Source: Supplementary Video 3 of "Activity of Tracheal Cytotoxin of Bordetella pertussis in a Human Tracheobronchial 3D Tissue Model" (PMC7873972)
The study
The authors grow human airway mucosa models from primary tracheobronchial epithelial cells and fibroblasts on a porcine small intestinal submucosa scaffold at an air-liquid interface. They add tracheal cytotoxin (TCT), lipopolysaccharide (LPS) or both to the apical side for 24 h and examine the epithelium, including its cilia.

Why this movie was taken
It is the pre-treatment recording for the LPS group; no toxin has been added yet. Matching movies were made for the other groups and again after 24 h. The model is pinned in a dish, submerged in medium at 37°C and, according to the methods, viewed with a 40× water immersion objective. The image is greyscale, with no fluorescent marker described for this recording. Single panel, 640 × 480 pixels, 100 frames per second for 10 s. The file has 1000 frames but only about 500 are distinct, so many may be repeats. No clock or scale bar is visible. The paper does not identify the dark round object or the small dark spots.

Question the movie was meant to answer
Before treatment, is there ciliary motion on the model surface, where in the field, and how fast is it?

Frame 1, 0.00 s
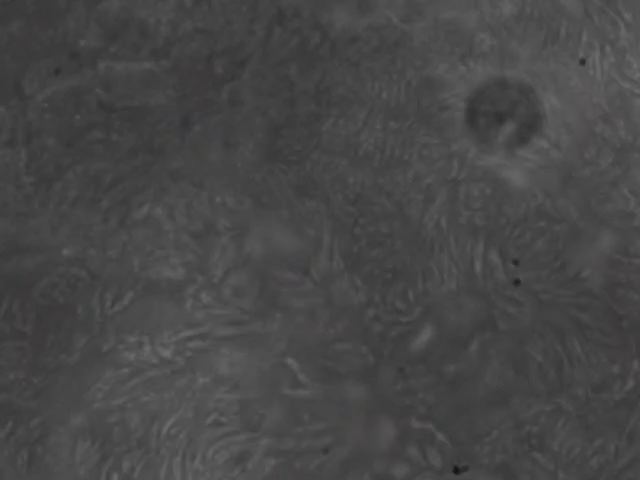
This is a rebuilt human airway lining before any toxin has been added: tracheobronchial epithelial cells growing over fibroblasts in a collagen-rich intestinal scaffold. In mature airway epithelium, basal cells renew the sheet, secretory cells make mucus, and multiciliated cells each carry a few hundred motile cilia. Axonemal dynein, burning ATP, slides the microtubule doublets to bend each cilium. Human airway cilia typically beat at around 10 Hz near body temperature, and their coordinated strokes carry mucus and trapped microbes away. *Bordetella pertussis* attacks this clearance. In other airway models, its peptidoglycan fragment TCT, helped by LPS, drives nitric oxide production, probably in secretory cells, and ciliated cells are damaged and lost. This model will receive LPS alone, so the recording sets its own baseline for ciliary motion.

The tissue has a dense texture of short, wavy strands, locally aligned in swirls. Without a label, these could be ciliary tufts seen from above, but scaffold collagen or fibroblasts showing through the sheet could look similar. The blurred, dark round body is probably a rounded or shedding cell, or a mucus globule, lying out of the focal plane; its identity is unknown. One still cannot show beating; fast, repeated motion at fixed sites would identify active ciliated cells.

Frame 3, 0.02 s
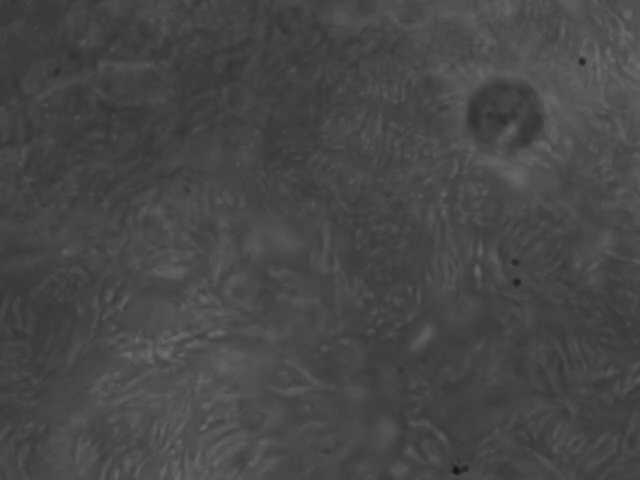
Many of the fine strands are probably cilia caught mid-stroke, since they change shape and arrangement within 20 ms. Below and beside the round body, individual strands bend, break up or reappear in new positions, while the broad pale patches and the oblong streak nearby hold their place. A shift of the whole tissue would have carried everything together, and collagen or fibroblasts should not rearrange this fast, so the scaffold explanation now looks weaker for these strands. At a typical 10 Hz, 20 ms is about a fifth of a beat, enough for dynein-driven sliding to swing a cilium through much of its stroke. Two frames cannot show a repeating cycle or give a frequency, and video compression may add to the finest changes.

The round body shifts very slightly and its inner pale streak looks clearer. Beating cilia beneath it may be nudging it, though a small focus change is possible. The small dark spots stay put, but they lie at the same places in the study's other recordings, so they belong to the optics and can report neither flow nor tissue movement.

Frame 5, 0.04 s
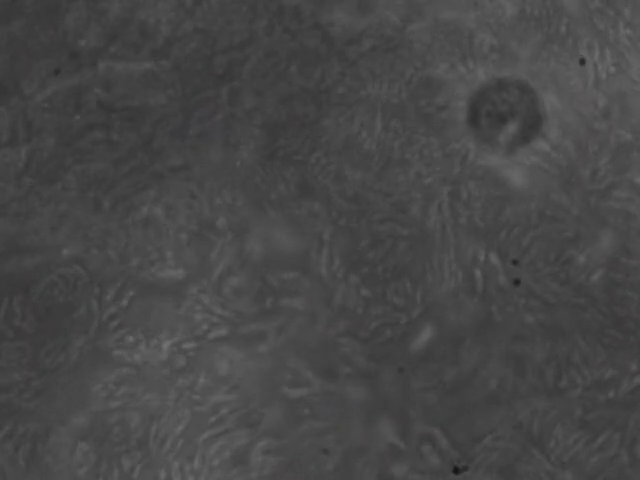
Cilia are probably sweeping on many cells at once, because the strands are redrawn again across the middle and lower-left of the sheet, well away from the round body. Around a smooth pale patch, the strands regroup into new short arcs, while the patch itself and a short bar beside it stay in place. That again argues against drift of the whole tissue. Below the round body, a beaded column now shows longer, straighter lines, as might happen when cilia seen partly end-on lie over during a stroke; a slight change of focus could do the same.

Neighbouring patches run in different directions, which suggests that cells share a beat axis only locally. Cultured airway sheets often show such patchwork polarity. The smooth patches may be non-ciliated cells, perhaps secretory, or cilia out of focus.

By 0.04 s, a 10 Hz cilium would have completed less than half a beat, so no cycle or frequency can be read yet. The dark spots remain stationary.

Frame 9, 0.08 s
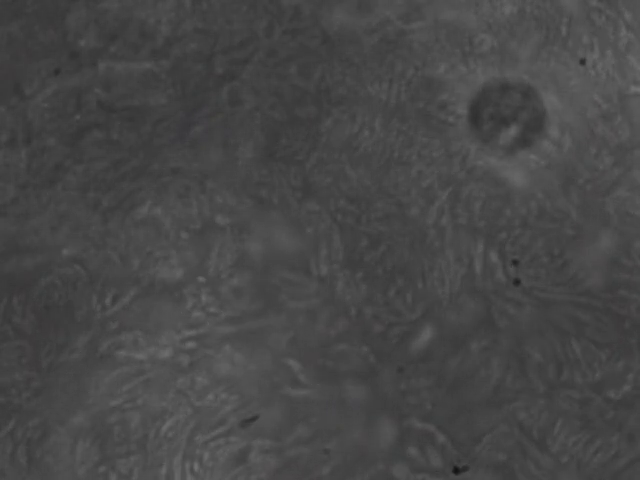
The cilia beside the paired dark spots have already come back almost to their shape at 0.00 s, so this is a repeating beat. Their bright marks match the first frame far better now than at the steps between, which puts one cycle near 0.08 s, or about 12 Hz. A fan of long parallel strands beside the spots behaves similarly: strands present at 0.00 s shorten by 0.04 s and lie over again at 0.06-0.08 s, probably as neighbours coupled through the surrounding fluid. Below the round body, the column of cilia changes more slowly. Its upper ends lean toward the body from about 0.06 s and it has not yet returned, so separate patches differ in phase and perhaps in rate.

A dark, rod-like speck appears by 0.06 s among the strands in the lower-left part of the sheet and then barely moves. It is probably a particle or mucus fragment tipped into view by cilia, but it gives no evidence of sustained transport. The round body edges slightly further while the oblong streak and pale patches of the tissue hold their place, which favours local pushing over stage drift.

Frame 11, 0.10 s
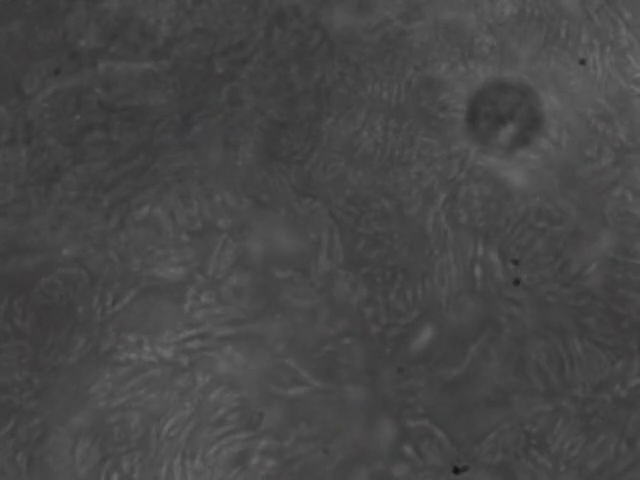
The cilia beside the paired dark spots have left the lying-over phase and look almost exactly as they did at 0.02 s, one beat of about 0.08 s earlier. The long parallel fan loosens within the same 20 ms into shorter arcs and oblique strands. A swing out and back is what dynein activity produces as it switches between opposite sides of the axoneme, and the near-exact repeat makes loss of focus an unlikely explanation.

Cilia in the lower-left patches have also completed a cycle. Their longer, curved, roughly parallel strands closely match those at 0.00 s, so they beat at about 10 Hz, slower than the patch beside the spots. Two cell groups in one sheet therefore run at different rates, and their phase relation must keep slipping. Each estimate still rests on one cycle sampled every 20 ms.

The rod-like speck among them has almost vanished, leaving a faint, broader mark. Probably a thin flake has been turned from edge-on to face-on by the cilia, which shows a local push but not directed transport. The round body shifts slightly again while the tissue's pale landmarks stay in place, still fitting local forces rather than stage drift.

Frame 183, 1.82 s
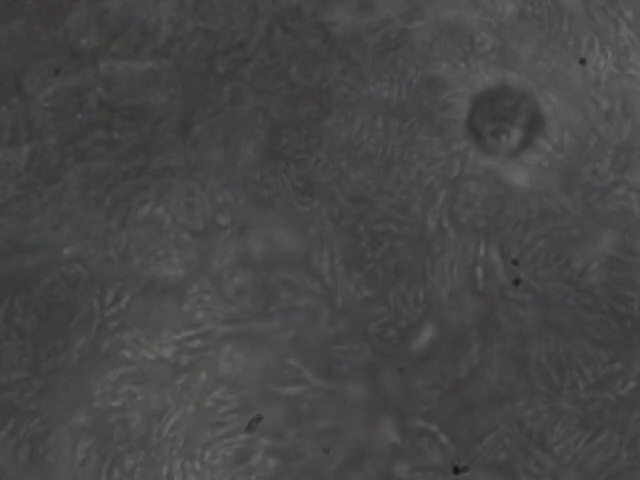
The ciliated patches are still beating about 1.7 s later, with their local orientations preserved, so this looks like sustained activity rather than a brief twitch. Cilia beside the paired spots stand nearly upright at 1.72 s, lean toward the spots by about 1.76 s, and stand up again by 1.80 s. That excursion of about 0.08 s suggests a beat near 12 Hz, while the lower-left patches take about 0.1 s. Both lie within the usual range for healthy human airway, but 20 ms steps make each single-cycle estimate rough.

The round body swings sideways and away from the spots by just under a tenth of its diameter over the same 0.1 s. This rocking rides on a slow advance: averaged over the cycle, the body sits about an eighth of its diameter nearer the spots than at the start. The pale landmarks in the tissue do not move that way, so the body is creeping over the epithelium while each beat rocks it. Its altered internal texture could mean slight rotation or a focus change.

The rod-like speck is absent, then returns at 1.78 s where it was first seen and tilts by 1.82 s. It is probably tethered debris rocked by cilia, showing force but no net clearance.

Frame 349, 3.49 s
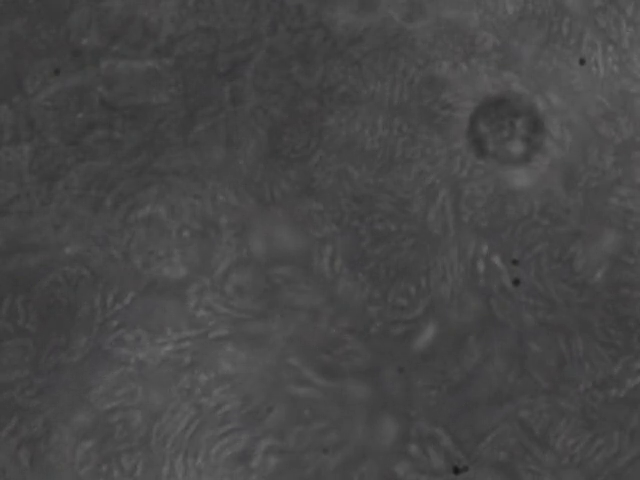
The cilia are still beating, but separate groups keep different rhythms. Beside the paired spots they lean over at 3.40 s, stand up by 3.43-3.44 s and lean again by 3.48 s, a cycle of about 0.08 s, or 12 Hz. Long arcs in the lower-left patches re-form after about 0.1 s, or 10 Hz. The column below the round body bows, then straightens and breaks up, and has not recovered its starting shape after 0.1 s, so its cells beat more slowly. Each cell or small group probably sets its own dynein-driven pace, with coupling too weak to entrain the neighbours.

The round body rocks sideways and back, and its average position is again slightly nearer the paired spots, by about a twentieth of its diameter since 1.82 s. The pale oblong streak has hardly moved, so the body itself is still creeping over the tissue. Several pale lobes have appeared inside it, perhaps because cilia are turning a loosely held cell or mucus globule, though a change in its depth could also reveal them.

The rod-like speck is faint, then gone, as before.

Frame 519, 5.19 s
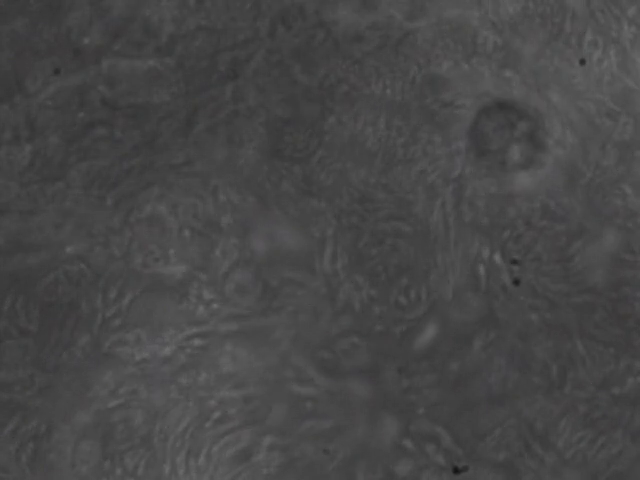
The ciliated cells keep the same rhythm halfway through the recording, so the untreated tissue gives a steady baseline. Cilia beside the paired spots stand nearly upright at 5.09 s, lean at 5.11-5.13 s, recover by 5.17 s and lean again at 5.19 s. That cycle of about 0.08 s suggests roughly 12 Hz, as before in this patch. The patches keep their positions and local beat axes, with no sign of slowing.

The round body swings toward the paired spots until about 5.13 s, then most of the way back, by about a tenth of its diameter, probably driven by the surrounding cilia. Its average position is now about an eighth of its diameter nearer the spots than at 3.49 s, and close to a third nearer than at the start. The tissue beneath has shifted far less, and the other way, so slow transport of the body over the epithelium is now clear. Its pale lobes are now mainly on one side and its rim is softer throughout this cycle, consistent with slow turning or a change of depth.

The rod-like speck flashes into view at its usual site and fades, still consistent with a tether.

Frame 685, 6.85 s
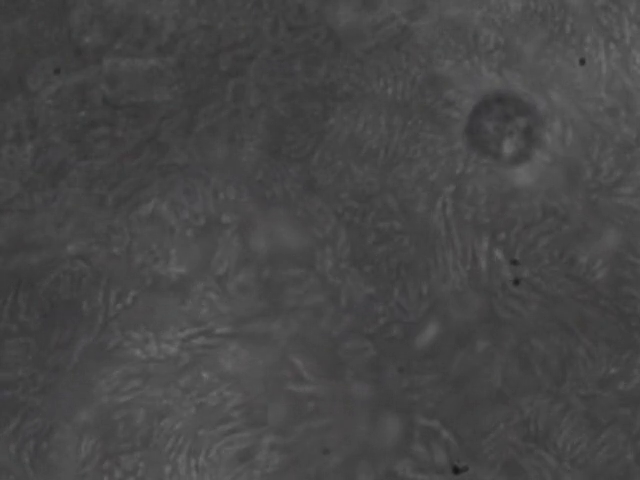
The ciliated cells are still beating, each patch at its own rate, so nearly seven seconds of recording show no fatigue before LPS. The cilia below the round body form a bowed column hooked at its upper end at 6.75 s, lose that shape through 6.77-6.83 s, and show a similar column again at 6.85-6.89 s. That cycle of about 0.12-0.14 s is only 7-8 Hz. Cilia beside the paired spots, a short distance away, repeat every 0.08 s over the same interval, so two neighbouring groups run at clearly different frequencies. Their patches and local beat axes are unchanged.

The round body has moved back from the paired spots by about an eighth of its diameter since 5.19 s, undoing part of its earlier advance. Even at its closest approach, near 6.80-6.83 s, it lies slightly farther away than it did then. Local patches probably push it in different directions as it shifts among them, or a loose attachment pulls it back. Its rim is sharper and one pale lobe now dominates, consistent with turning or a small change in depth.

The rod-like speck appears only at 6.80-6.83 s and is gone by 6.84 s, probably tipped into view for part of the beat without being carried off.

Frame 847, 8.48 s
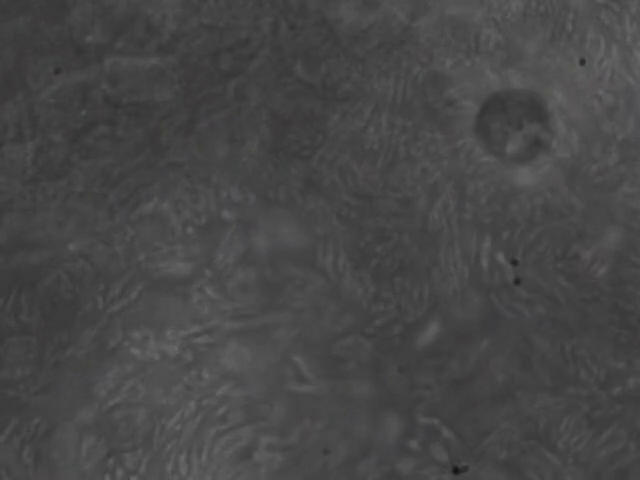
The cilia beside the paired spots are still beating at about 12 Hz, so their rhythm has held through nearly 8.5 s, and this tissue has vigorous, regular ciliary motion before LPS. They lean toward the spots at 8.38 s, stand upright by 8.42-8.44 s, and lean again at 8.46 s in almost the same shape. The next step matches too, with 8.48 s repeating 8.40 s. That close repeat gives a cycle of about 0.08 s, within the limit of 20 ms sampling.

The round body does not return exactly over that same beat, ending about a twentieth of its diameter from where it began, because it rocks more slowly, at about 9 Hz. Its motion is therefore probably driven by a different patch, beneath or beside it. It has also moved sideways by about an eighth of its diameter since 6.85 s, with almost no change in its distance from the spots. The tissue landmarks have shifted much less, so the body is being carried across the sheet in a new direction. Its pale interior has become a wedge reaching the rim throughout the cycle, consistent with turning or a depth change.

The rod-like speck appears only faintly at 8.42 s, at its usual site, so it still shows no clearance.

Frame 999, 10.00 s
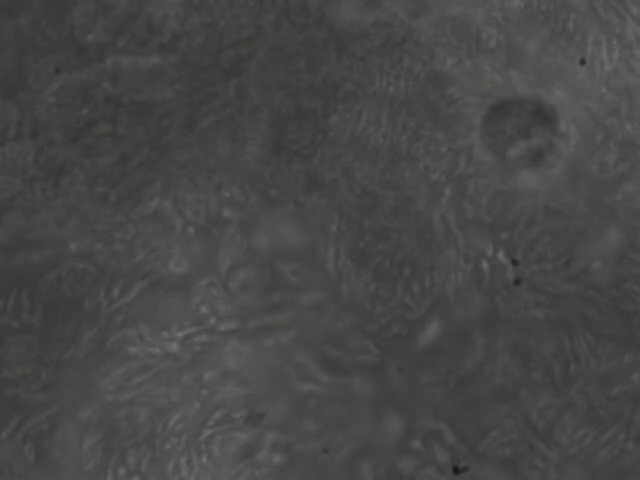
The ciliated cells finish the recording still beating, so this model enters LPS treatment with steady, widespread ciliary activity. Cilia beside the paired spots form broken, leaning marks at 9.92 s, stand more upright at 9.94-9.96 s, then break up and lean again; 9.98 and 10.00 s closely repeat 9.90 and 9.92 s. Over the whole recording this patch holds 12.3 Hz, the lower-left patches about 10 Hz and the column below the round body about 7.6 Hz. The sheet is therefore a mosaic of steady but unequal beat rates.

The round body swings sideways and back at its own 9 Hz. Its outline narrows near 9.96-9.98 s and broadens again, probably because cilia tilt or squeeze a soft cell or mucus globule. It has gone on moving sideways, by roughly another eighth of its diameter since 8.48 s. It ends a little over a quarter of its diameter from its start relative to the tissue. A fixed tether does not fit that; a loose attachment or local ciliary pushing does.

The rod-like speck shows faintly at 9.90 s, vanishes and returns at 10.00 s close to its usual site. The cilia clearly exert force, but neither object reveals steady directed clearance, so this baseline measures beating better than transport.

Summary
This untreated human airway epithelium keeps its cilia beating for the whole 10 s. In airway multiciliated cells generally, ATP-driven axonemal dynein bends each cilium, and aligned strokes move mucus. Here, local groups of cilia share a beat axis, but neighbouring patches differ in direction, phase and frequency. Redrawn strands (0.02-0.04 s) revealed active strokes. By 0.08 s the cilia beside the paired spots had completed one beat, and by 0.10 s the lower-left patches had too. The same cycles recurred at 1.72-1.82, 3.40-3.49, 5.09-5.19, 6.75-6.85, 8.38-8.48 and 9.90-10.00 s at unchanged rates, with no visible fatigue.

The round body, probably a shedding cell or mucus globule, rocks at about 9 Hz by roughly a tenth of its diameter. It creeps toward the paired spots from the start until about 5.4 s, by close to a third of its diameter, and partly retreats by 6.8 s. From about 6.3 s it also moves steadily sideways. It ends a little over a quarter of its diameter from its start after allowing for slow tissue drift of about a tenth of a diameter. Displacement with a reversal and a turn fits a loose attachment or local ciliary pushing better than either a fixed tether or steady clearance. The dark spots are on the optics, since they appear at the same places in the study's other recordings.

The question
Yes, there is ciliary motion before treatment, and the movie answers this clearly. It is widespread: about four-fifths of the field pulses strongly at ciliary frequencies, including the areas around the round body, beside the paired spots, through the middle and across the lower-left patches. Weak areas are parts of the dim upper-left region, the left edge and several smooth patches, which could be non-ciliated or out of focus.

The median local frequency is about 10 Hz, and most of the active field lies between about 6.5 and 12.5 Hz, provided the file timing is correct. The patch beside the paired spots beats at 12.3 Hz, the lower-left patches at about 10 Hz and the column below the round body at about 7.6 Hz. This is comparable to about 11 Hz measured in human bronchial brushings without COPD (PMC8469815). Effective 20 ms sampling makes single cycles rough, but averaging over 10 s gives firm rates. Transport speed and the LPS response are not answered here.

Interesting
First, vigorous beating produces little visible directed clearance. The body wanders, and the rod-like speck flashes at nearly the same site about ten times a second until about 7 s, then becomes faint. It is probably a thin flake turned edge-on by the cilia around it. Patchwork polarity, or attachment to mucus or cells, could explain the poor transport. I am moderately sure of the poor transport of these objects, but not of the cause. Free tracer beads, compared with beat-axis maps and basal-foot orientation, would test it.

Second, the body's outline and pale lobes change as it rocks (3.49, 6.85, 9.96-10.00 s), so it may be soft, or rolling through focus. I have low confidence in its identity. Membrane, nuclear and MUC5AC/MUC5B staining with fast z-imaging would distinguish a shedding cell from mucus.

Third, the sheet is a frequency mosaic. Adjacent patches hold different rates for 10 s, so they keep slipping in phase and cannot sustain one metachronal wave. The body's 9 Hz rocking matches neither the 12.3 Hz nor the 7.6 Hz patch nearby, so cilia beneath or beside it probably drive it. I am confident of the mosaic, less so of the driver, because the body's own motion hides the cilia under it. Phase maps at 200 frames per second or more, before and after mucus removal, would test whether mucus or closer coupling synchronises the patches.

